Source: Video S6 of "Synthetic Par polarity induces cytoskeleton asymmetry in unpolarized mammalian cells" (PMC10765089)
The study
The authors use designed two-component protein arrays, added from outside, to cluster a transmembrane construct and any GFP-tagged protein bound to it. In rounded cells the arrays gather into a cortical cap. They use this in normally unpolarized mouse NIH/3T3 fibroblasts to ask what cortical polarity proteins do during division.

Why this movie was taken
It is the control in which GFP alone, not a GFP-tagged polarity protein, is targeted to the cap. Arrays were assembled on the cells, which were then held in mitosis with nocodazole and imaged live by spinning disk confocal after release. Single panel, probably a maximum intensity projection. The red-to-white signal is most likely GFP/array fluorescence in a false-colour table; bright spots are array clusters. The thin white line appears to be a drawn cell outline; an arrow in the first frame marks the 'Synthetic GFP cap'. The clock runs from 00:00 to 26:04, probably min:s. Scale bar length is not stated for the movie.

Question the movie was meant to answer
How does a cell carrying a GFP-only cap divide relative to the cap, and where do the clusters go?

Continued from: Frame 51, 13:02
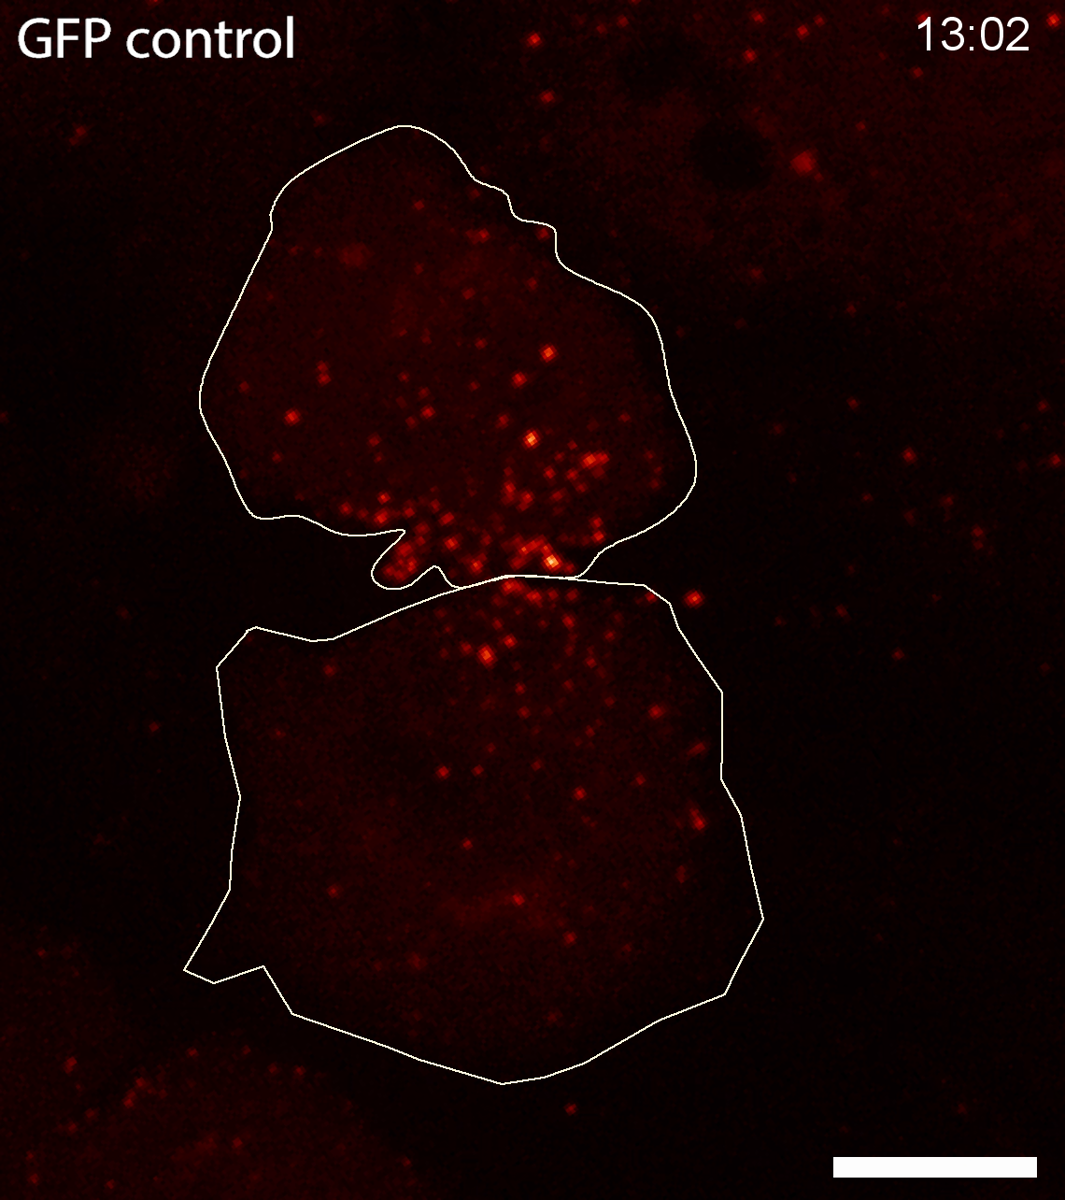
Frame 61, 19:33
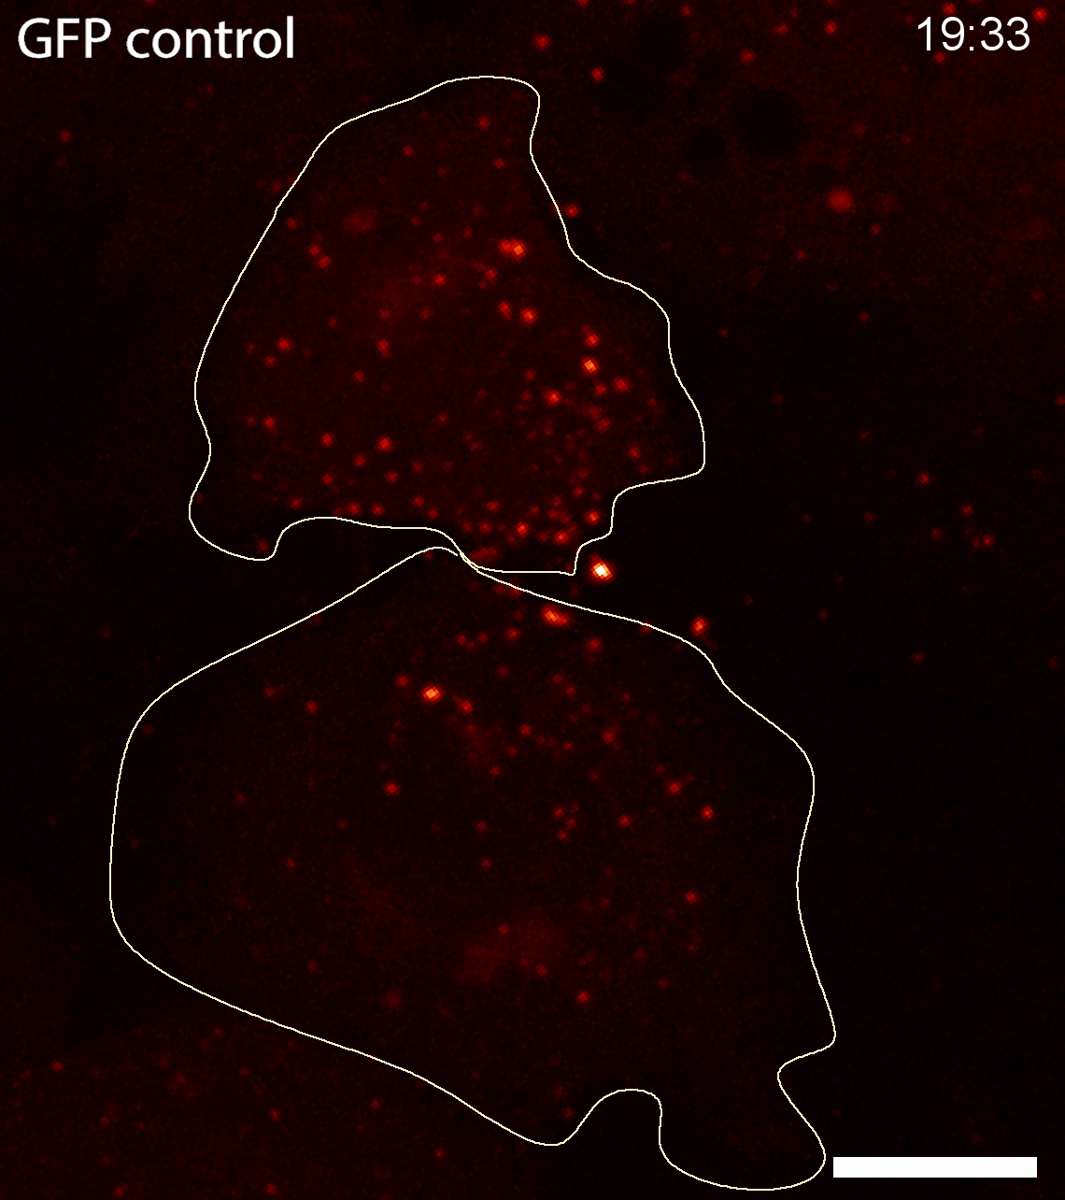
The daughters are moving from cytokinesis into interphase-like spreading. The daughter with fewer clusters has spread much further, gaining about 40% in area, with lobes at its far end that are probably Rac-driven protrusions; the other gained about 10% and mainly changed shape. One footprint is now about 1.8 times the other, but unequal spreading can explain this without unequal division. A faint diffuse glow, perhaps internal membranes, has shifted farther from the division site in the cluster-poor daughter, while the glow in its sister stayed in place, so the growing distance between the daughters comes largely from one-sided spreading. The contact has narrowed, though abscission cannot be judged.

The equatorial accumulation is loosening mainly in the cluster-rich daughter. Its cluster-filled lobe has been withdrawn and its clusters are spread more widely, with only a looser band left near the contact. Once the ring's contractility fades, outward membrane spreading would carry surface arrays apart. In the cluster-poor daughter, clusters also extend deeper but still lie almost entirely in the half facing the contact, so its newly spread far side has received few. Inheritance remains unequal, about 3:2, less skewed than before, probably because some clusters at the contact had been hard to assign.

The brightest cluster now lies just outside the outline beside the contact, perhaps on thin membrane or a bridge remnant. It may be the bright one previously inside the cluster-rich daughter's edge.

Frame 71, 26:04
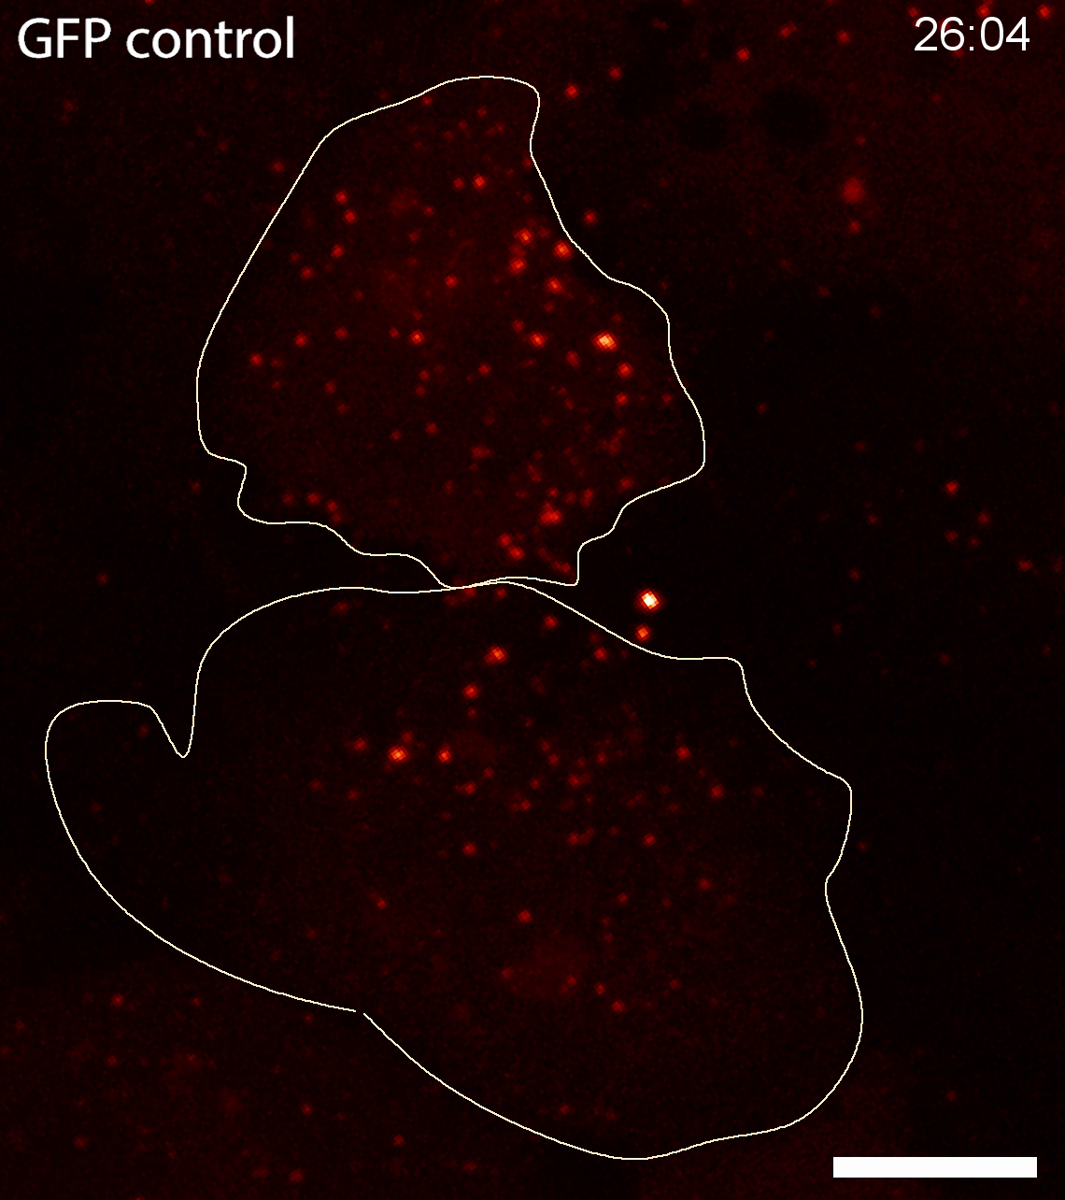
The daughters have almost stopped gaining area and are instead reshaping as they re-enter interphase. The cluster-poor daughter's outline extends into a broad new side lobe while its far end has drawn in and rounded, so protrusion in one place is balanced by retraction in another and its footprint stays nearly twice its sister's. The lobe is probably Rac-driven, but its GFP barely exceeds background, so it must be very thin and is known mainly from the drawn outline. The cluster-rich daughter has mainly drawn in a corner near the contact.

The imposed asymmetry has largely dissolved in the cluster-rich daughter: its band beside the contact is nearly gone, leaving a small group on one side, and clusters near the contact are hardly denser than elsewhere. This fits a return to the uniform surface distribution described for adhered interphase cells (PMC7617542). The cluster-poor daughter remains polarized: its brighter clusters now lie deeper, yet nearly all remain in the half facing the contact and almost none have entered the new lobe. Retrograde actin flow could keep surface arrays out of fresh lamella, or they may simply not have spread that far yet. The cluster-rich daughter holds roughly 60-65% of the cluster signal, so the cap was split between both, unevenly, and neither rebuilt it.

The two bright clusters outside the contact are now much closer together, and both have moved, each by about an eighth of the original cell's diameter, so neither is fixed to the substrate. A mobile membrane remnant or unoutlined thin membrane is possible. Abscission remains unresolved.

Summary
Arrays added from outside cross-link a transmembrane construct and concentrate its bound GFP on one side of a rounded fibroblast, giving a normally unpolarized cell a molecular asymmetry without a polarity protein. At 00:00 the cell was rounded and unfurrowed, with a dense cap and sparser clusters elsewhere; the held opening frames add no biological time. By 06:31 it had elongated and begun furrowing midway along its length, through the cap, with halves nearly equal in area. Clusters formed an equatorial band, partly because the cap already lay there and partly because clusters became more concentrated at the equator. By 13:02 cytokinesis was nearly complete: two flattened daughters met along a short contact, with clusters crowded beside it and more in one daughter. By 26:04 the cluster-rich daughter had lost most of this crowding, probably through membrane spreading, since the clusters are described as endocytosis-resistant and uniformly spread on adhered interphase cells (PMC7617542). The cluster-poor daughter spread much further, mostly before 19:33, and kept its clusters in the half facing the contact. Spindle, actin and membrane were unlabelled, so spindle axis, flow and abscission are inferred.

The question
The cell divided across its GFP cap, with the division axis roughly parallel to the cap-bearing side, and produced halves of nearly equal area. Both daughters inherited clusters, one about 60-65% of the cluster signal at the end; the authors' closing label calls this "Symmetric cap segregation". By contrast, in the paper's GFP-Par3 movie (Video S7) one daughter kept about 98% or more, so the unevenness here is small. The movie answers the question for this cell. Frames 00:00, 06:31 and 13:02 show cap position, furrow placement and sharing; 19:33 and 26:04 show dispersal. A clustered patch neither pointed the division axis at itself nor passed whole to one daughter. One cell cannot show whether orientation is random or whether mildly uneven sharing is typical, and daughter volumes were not measured.

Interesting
1. The middle fifth of the division axis went from nearly half of the cluster signal to about two thirds by 06:31, although the future poles were already sparse. Cross-linked membrane proteins may report equatorial contraction, polar membrane expansion or cortical flow; flow of actin toward the equator is minimal in human epithelial cells (PMC5673306). Confidence in the concentration is moderate, because the cell may have turned between time points; in flow, low. Imaging every few seconds with labelled actin and myosin, with and without blebbistatin added at anaphase, would test it.

2. From 19:33 the cluster-poor daughter had a footprint nearly twice its sister's, though the halves were equal at furrowing. The cluster-poor daughter was also the larger one in the single GFP-Par3 cell. A heavier array load might slow spreading, but chance, available space or a real volume difference are equally possible. Confidence in a causal link is low. Measuring volume and spreading against cluster load across many sister pairs, including cells without arrays, would test it.

3. Two bright clusters outside the outlined daughters, beside the contact, both moved and came close together by 26:04. They may ride a midbody or bridge remnant, thin unoutlined membrane, or shed debris. Confidence in movement is moderate, because five time points leave their identity to brightness and position; in what carries them, low. Membrane and midbody markers with continuous tracking would distinguish these.

